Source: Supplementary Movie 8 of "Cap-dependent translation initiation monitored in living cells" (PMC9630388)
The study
The authors label translation initiation factors in living cells and follow their diffusion by fluorescence correlation spectroscopy and single-particle tracking, to study how the factors bind the 5' cap of mRNAs in fibroblasts and neurons.

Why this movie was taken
It images single ARC mRNAs together with single molecules of the cap-binding factor eIF4E. The text appears to match it to dendritic branches of cultured cortical neurons from ARC P/P mice after withdrawal of the sodium channel blocker TTX, which triggers neuronal activity. Endogenous ARC mRNA carries PP7 binding sites and is labelled by the coat protein PCP-GFP; exogenous Halo-eIF4E carries the dye JF646. The caption gives no colours; from the matching figure, magenta is probably Halo-eIF4E and green PCP-GFP. Single panel with both channels overlaid. The matching figure was recorded at 100 Hz; the printed clock runs from 00:00:00 to 00:03:19 without units and may not show real time. Scale bar 1.6 µm.

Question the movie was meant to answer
How do single eIF4E molecules and ARC mRNAs move, and how are their positions and movements related over time?

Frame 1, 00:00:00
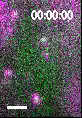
A cortical neuron is probably being filmed here as it supplies itself with ARC, an activity-induced protein that tunes synapses. After TTX withdrawal, renewed firing is known to switch on ARC transcription, and the mRNAs travel into dendrites, where they can be translated locally. Translation typically starts when eIF4E grips the 5' cap and, with eIF4G and eIF4A, helps recruit the small ribosomal subunit; 4E-BPs can block this by occupying eIF4E. PCP-GFP marks the mRNA through its PP7 sites and Halo-eIF4E marks the cap-binding factor, so sustained joint movement would suggest binding, whereas brief overlap could be chance. Unlabelled endogenous eIF4E will be missed.

Diffuse eIF4E fills areas on both sides of a central eIF4E-poor band, while the PCP-GFP haze crosses band and flanks with no clear enrichment. The band therefore looks PCP-GFP-dominated because eIF4E is scarce in it, and it need not be the dendrite; the eIF4E-rich areas may be cytoplasm of neighbouring processes. Two compact eIF4E spots stand out, one at the band's flank and one farther along it; free eIF4E should blur, so these are restrained molecules or small clusters. The second has a clear PCP-GFP core. A spot on the band's opposite side carries the two signals about equally, with an eIF4E patch lacking PCP-GFP roughly 1.3 µm away. The two-channel spots are candidate eIF4E–ARC mRNA complexes, but one frame cannot establish binding or motion.

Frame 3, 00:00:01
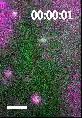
Both bright eIF4E spots are holding their places, which fits molecules tied to something large and slow rather than free protein. Neither shifts by more than about a tenth of a micrometre, near the noise. If one clock step is one 10 ms exposure, a free protein diffusing at a few µm²/s would typically move several tenths of a micrometre. An mRNP is one possible anchor; a membrane, a protein cluster or dye stuck to the glass would look as still.

The pale spot on the band's opposite side also stays put and keeps eIF4E and PCP-GFP at about equal strength, so it too is a candidate eIF4E–ARC mRNA pair. The eIF4E patch 1.3 µm from it weakens by about two fifths but is still detectable. It has no PCP-GFP of its own; a molecule may be moving out of focus or blinking, and this is not evidence of release from the ARC cap. The spot bordering the eIF4E-rich neighbouring region looks sharper, but one step cannot separate arrival from flicker.

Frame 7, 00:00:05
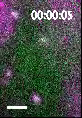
The eIF4E in both bright spots stays confined across four more clock steps, which strengthens the case for an anchor: free protein would have wandered off or blurred. The lower, two-channel spot keeps its overlap and, averaged over these steps, the same eIF4E excess over PCP-GFP, so eIF4E may be held on an ARC mRNA there. Because neither signal has yet travelled, a shared stationary anchor or chance overlap explains it equally well. The flank spot loses about two fifths of its eIF4E by 00:00:03–00:00:04 and partly recovers in place while its fainter PCP-GFP hardly changes. A focus change should dim both, so dye flicker or eIF4E turnover fits better.

The probable ARC mRNA on the opposite side also stays put, perhaps docked on cytoskeleton or near a synapse, though neither is visible. Weak eIF4E signal returns 1.3 µm away at the place of the first patch, too far to show a cap encounter. A new diffuse eIF4E patch nearly 2 µm from the mRNA may be a passing molecule or noise. The spot bordering the eIF4E-rich neighbouring region persists, so it is probably a real slow particle.

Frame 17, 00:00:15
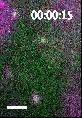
The eIF4E at the dendritic flank site loses signal in this interval. After a brief peak near 00:00:08 it fades stepwise to about half by 00:00:15, without leaving its place, while the PCP-GFP there falls much less. One or more Halo-eIF4E molecules may have detached, or their dye bleached or gone dark; loss of focus should have dimmed both signals alike.

The lower spot keeps its pale, two-channel core within about 0.1 µm and most of its eIF4E, so it remains the best candidate for eIF4E held on an ARC mRNA, although a shared stationary anchor still fits.

On the opposite side, the probable ARC mRNA stays docked and carries eIF4E and PCP-GFP in near-equal amounts when a few steps are averaged. Its leaning one way or the other in single frames, including the extra eIF4E at 00:00:07–00:00:08, is within noise and compression, so brief sampling of the cap cannot be read from it.

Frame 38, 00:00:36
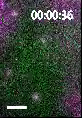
The lower particle abruptly loses eIF4E while its PCP-GFP stays. Between about 00:00:15 and 00:00:19 its eIF4E falls by roughly a quarter, whereas PCP-GFP falls by under a tenth, and the eIF4E then holds level to 00:00:36. Such a step fits one or a few Halo-eIF4E molecules bleaching or leaving a particle that keeps others; the movie cannot tell which. The unequal loss also shows that the two signals are not simply one fluorophore bleeding into both channels. Both shift together by about 0.1 µm, a first hint that they ride on one object. The overlap has lasted about 36 clock steps, roughly 0.36 s if each is 10 ms, so chance passage becomes unlikely.

At the flank, eIF4E signal strengthens in place around 00:00:29 and then weakens, so the earlier loss was partly reversible, by blinking or rebinding.

On the opposite side, the probable ARC mRNA becomes modestly eIF4E-leaning because its PCP-GFP falls while eIF4E holds; no eIF4E joins. The eIF4E-only patch 1.3 µm away recurs around 00:00:22–00:00:24, at 00:00:31 and at 00:00:34, always at the site where it began, so eIF4E there is confined and apparently separate from the mRNA.

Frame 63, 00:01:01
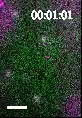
The lower particle now shows eIF4E and PCP-GFP moving as one. Both signals creep along the band until about 00:00:48, some 0.2 µm from where they started, then turn back together and have retraced about 0.15 µm by 00:01:01, staying matched to within a few hundredths of a micrometre. The other particles barely move, so stage drift does not explain it. This favours eIF4E and ARC mRNA on one object, although a vesicle or other carrier emitting in both channels would do the same. If each clock step is 10 ms, about 0.6 s has passed and a free mRNA at a plausible 0.1 µm²/s would typically have moved about half a micrometre, so even this particle is restrained. In other work, 68% of Arc mRNPs made no motor run in a minute (PMC10946522), so docked ARC mRNAs would be expected.

The lower particle's two signals dim together, which fits bleaching better than selective eIF4E release. The flank spot persists, weaker but still eIF4E-leaning.

On the opposite side, the probable ARC mRNA stays within about 0.1 µm and returns to near-equal signals; its frame-to-frame leanings are partly compression.

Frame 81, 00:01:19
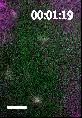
The lower eIF4E and PCP-GFP signals continue their shared return, moving another 0.13 µm or so in the same direction and passing their starting place by 00:01:19. Since 00:00:48 the pair has covered nearly 0.3 µm, about 0.9 µm/s if each clock step is 10 ms. That approaches the 1.1–1.3 µm/s mean speed of Arc mRNP motor runs in other neurons (PMC10946522), but so short a stretch could equally be a tether or local cytoskeleton moving. The joint movement makes an accidental overlap of two separately anchored spots unlikely; a shared non-mRNA carrier still fits. Followed at its moving position, the particle's eIF4E and PCP-GFP hold nearly level, so there is no sign of release.

The flank spot keeps its eIF4E signal until about 00:01:10 and then weakens by about a third, with less change in PCP-GFP. It still leans toward eIF4E on average. Because it has faded and returned before, dye blinking or eIF4E turnover are both possible.

The probable ARC mRNA on the opposite side flickers in place with near-equal signals and no convincing eIF4E arrival.

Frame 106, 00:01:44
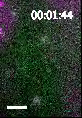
EIF4E molecules now appear briefly away from the labelled ARC mRNAs. The eIF4E-only site 1.3 µm from the opposite-side mRNA lights up again at 00:01:28–00:01:30 and weakly at 00:01:35 and 00:01:40, within about 0.2 µm of where it appeared before. Repeated return to one spot points to a fixed binding place, perhaps an unlabelled mRNA or a membrane, or to one blinking molecule held there. At 00:01:31 a separate compact eIF4E spot without obvious PCP-GFP appears about 1.1 µm inward of the flank site, for a single step, as expected of a molecule that pauses and then diffuses off. The flank signal brightens in the same step and fades again.

Another eIF4E spot appears at 00:01:36 about 1.1 µm from the opposite-side mRNA and lies roughly 0.9 µm away and dimmer at 00:01:37, then is lost. That could be a passing molecule, but two steps do not make an approach, and the mRNA gains no clear eIF4E.

The lower two-channel particle finishes its shared shift by about 00:01:25 and then sits still, still with both signals. Its overlap has lasted about 1 s if each clock step is 10 ms, far longer than these visits.

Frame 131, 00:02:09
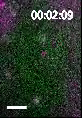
An eIF4E molecule, or a few, pauses at the recurring eIF4E-only site about 1.3 µm from the opposite-side ARC mRNA. The spot is absent at 00:02:07, becomes by far the brightest eIF4E event of the movie so far outside the persistent particles at 00:02:08, and is still present but weaker at 00:02:09, with no matching PCP-GFP. A freely diffusing molecule should blur more, so it is probably bound, perhaps to an unlabelled mRNA, since eIF4E serves most capped transcripts. Its return to a place used earlier supports a fixed binding site. Blinking on of a molecule already there would look the same, and the spot shows no approach to the ARC mRNA.

The lower two-channel particle remains where its shared shift left it, apart from a slight joint wobble of under 0.1 µm, extending its overlap to about 1.3 s if each step is 10 ms. Nothing at its edge rises clearly enough to suggest eIF4E exchange.

The flank spot keeps a modest eIF4E lean in place. The opposite-side mRNA stays docked, faint, with near-equal eIF4E and PCP-GFP.

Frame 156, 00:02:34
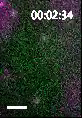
The eIF4E pause at the recurring site ends: its spot brightens once more at 00:02:10 and has gone by 00:02:11. The bright part of this visit thus lasted three steps, about 30 ms if each is 10 ms, whether the molecule unbound, bleached or went dark. At 00:02:33 a second compact eIF4E spot without clear PCP-GFP appears for one step near the eIF4E-rich area beyond the band, about 3 µm from the opposite-side ARC mRNA, consistent with another short stop away from labelled mRNA.

The docked ARC mRNA on the opposite side creeps by only about 0.1 µm and keeps near-equal eIF4E and PCP-GFP, with no eIF4E arrival that stands above its usual flicker.

At the flank, the spot stays near its usual place and keeps an eIF4E lean; single-frame offsets of 0.1–0.2 µm are within the noise of so faint a particle, so they do not show movement or a second molecule.

The lower two-channel particle stays in place. Its overlap now spans about 1.5 s if each step is 10 ms, with both signals still together after their earlier shared movement.

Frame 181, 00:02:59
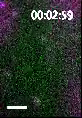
A second eIF4E spot appears beside the flank particle. At 00:02:39 it lies about 0.5 µm away along the band's edge, nearly as bright as the flank spot and without matching PCP-GFP, while the original spot stays in place. It weakens, partly returns at 00:02:43–00:02:44 and is lost by 00:02:47. This is best read as another eIF4E molecule pausing nearby, or blinking there, rather than the flank particle moving. The flank particle itself keeps a modest eIF4E lean afterward.

The lower two-channel particle remains restrained, so eIF4E held on an ARC mRNA is still possible, as is a shared non-mRNA carrier. Its overlap now spans about 1.8 s if each step is 10 ms. A free mRNP at 0.1 µm²/s would typically have moved about 0.8 µm; this one has ranged over only some 0.35 µm. Near 00:02:42 its eIF4E and PCP-GFP sit about 0.15 µm apart, but they merge again within a few steps, so this is no sign of release and may be noise.

The probable ARC mRNA on the opposite side stays docked with near-equal signals, and its small leanings are too weak to call a cap encounter.

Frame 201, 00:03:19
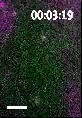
The lower eIF4E and PCP-GFP signals are still together at the end, about 2 s after the start if each clock step is 10 ms. In this last interval they stay within about 0.1 µm, having earlier moved out and back as a pair. That fits eIF4E held on a nearly static ARC mRNA, but a non-mRNA carrier with both signals remains possible, and overlap alone does not report translation. The particle's initial eIF4E excess is gone and the two signals are now even.

The probable ARC mRNA on the opposite side also stays put and ends compact with near-equal signals, with no clear eIF4E arrival. A compact eIF4E spot without clear PCP-GFP appears for one step at 00:03:03, about 1.1 µm from the flank particle, another likely short pause or blink away from labelled mRNA.

The flank particle drops almost into background at 00:03:05–00:03:06, returns faintly with an eIF4E lean, and is barely above background in the last frame. Its earlier recoveries make detachment, bleaching and another dark spell indistinguishable now that the movie ends.

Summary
After TTX withdrawal, renewed firing is known to induce ARC transcription, and ARC mRNA travels into dendrites for local translation. eIF4E starts cap-dependent initiation by gripping the mRNA's 5' cap. Here Halo-eIF4E and PCP-GFP share compact sites in and beside an eIF4E-poor band lying between eIF4E-rich areas; which of these is the dendrite is not certain. If each clock step is 10 ms, the movie covers about 2 s.

Three particles are followed from 00:00:00 to 00:03:19, and a fourth sits at the border of an eIF4E-rich area. The lower one carries both signals throughout. It moves about 0.2 µm one way by 00:00:48, then about 0.3 µm back by 00:01:25, with eIF4E and PCP-GFP in step, while the others hardly move. It loses about a quarter of its eIF4E between 00:00:15 and 00:00:19 with little loss of PCP-GFP, and its eIF4E excess disappears by the end. The flank particle loses half its eIF4E by 00:00:15, partly recovers, and ends faint but eIF4E-leaning. The opposite-side particle, probably ARC mRNA, keeps near-equal signals apart from a modest eIF4E lean around 00:00:22–00:00:42, and creeps by about 0.15 µm. eIF4E without clear PCP-GFP flashes elsewhere, most strongly at 00:02:08–00:02:10, and also at 00:01:31, 00:01:36, 00:02:33, 00:02:39 and 00:03:03. No long-range transport is visible.

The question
The movie answers this partly. The persistent eIF4E and probable ARC mRNA are nearly static, with excursions of a few tenths of a micrometre. In other neurons, 68% of Arc mRNPs made no motor run in a minute (PMC10946522). At the lower particle the two signals overlap for the whole movie and move together out and back, too closely for chance passage or two separate anchors. This supports eIF4E held on an ARC mRNA, although a carrier such as a vesicle or a broadly fluorescent granule could do the same. eIF4E elsewhere appears for one to a few steps. The movie shows no clear arrival of eIF4E on an ARC mRNA, and the step loss at the lower particle could be release or bleaching, so it gives no dependable dwell time and no evidence of translation.

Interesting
1. eIF4E returns repeatedly to one site about 1.3 µm from the opposite-side mRNA, within about 0.2 µm each time, without clear PCP-GFP: at 00:00:00, 00:00:22–00:00:24, 00:00:31, 00:01:28–00:01:30 and 00:02:08–00:02:10. It may be an unlabelled capped mRNA sampled by eIF4E, or one anchored, blinking molecule. The recurrence is fairly sure, its cause not. A cap-binding mutant of Halo-eIF4E should return less if a cap causes these stops.

2. The lower particle's eIF4E-to-PCP-GFP ratio falls from about 1.7 to 1.2 by 00:00:20 and to about 1.0 by the end, while the flank particle stays near 1.5 from a start near 2, and the opposite-side particle ends near 1, where it began. Diffuse eIF4E also about halves, so bleaching probably contributes, but the sharp early step could include eIF4E release. Varying laser exposure would separate them, and neurons lacking PP7 sites or Halo dye would expose autofluorescent or non-mRNA particles.

3. Diffuse eIF4E is two to three times stronger beside the central band than within it throughout, whereas the PCP-GFP haze changes little between them. In the companion movie of ARC mRNA, eIF4E fills the neurite and the PCP-GFP haze extends well beyond it. The eIF4E-rich areas may therefore be neurites and the band a gap or a thin process. The pattern is sure, its identity not; a membrane or dendrite marker would test it.

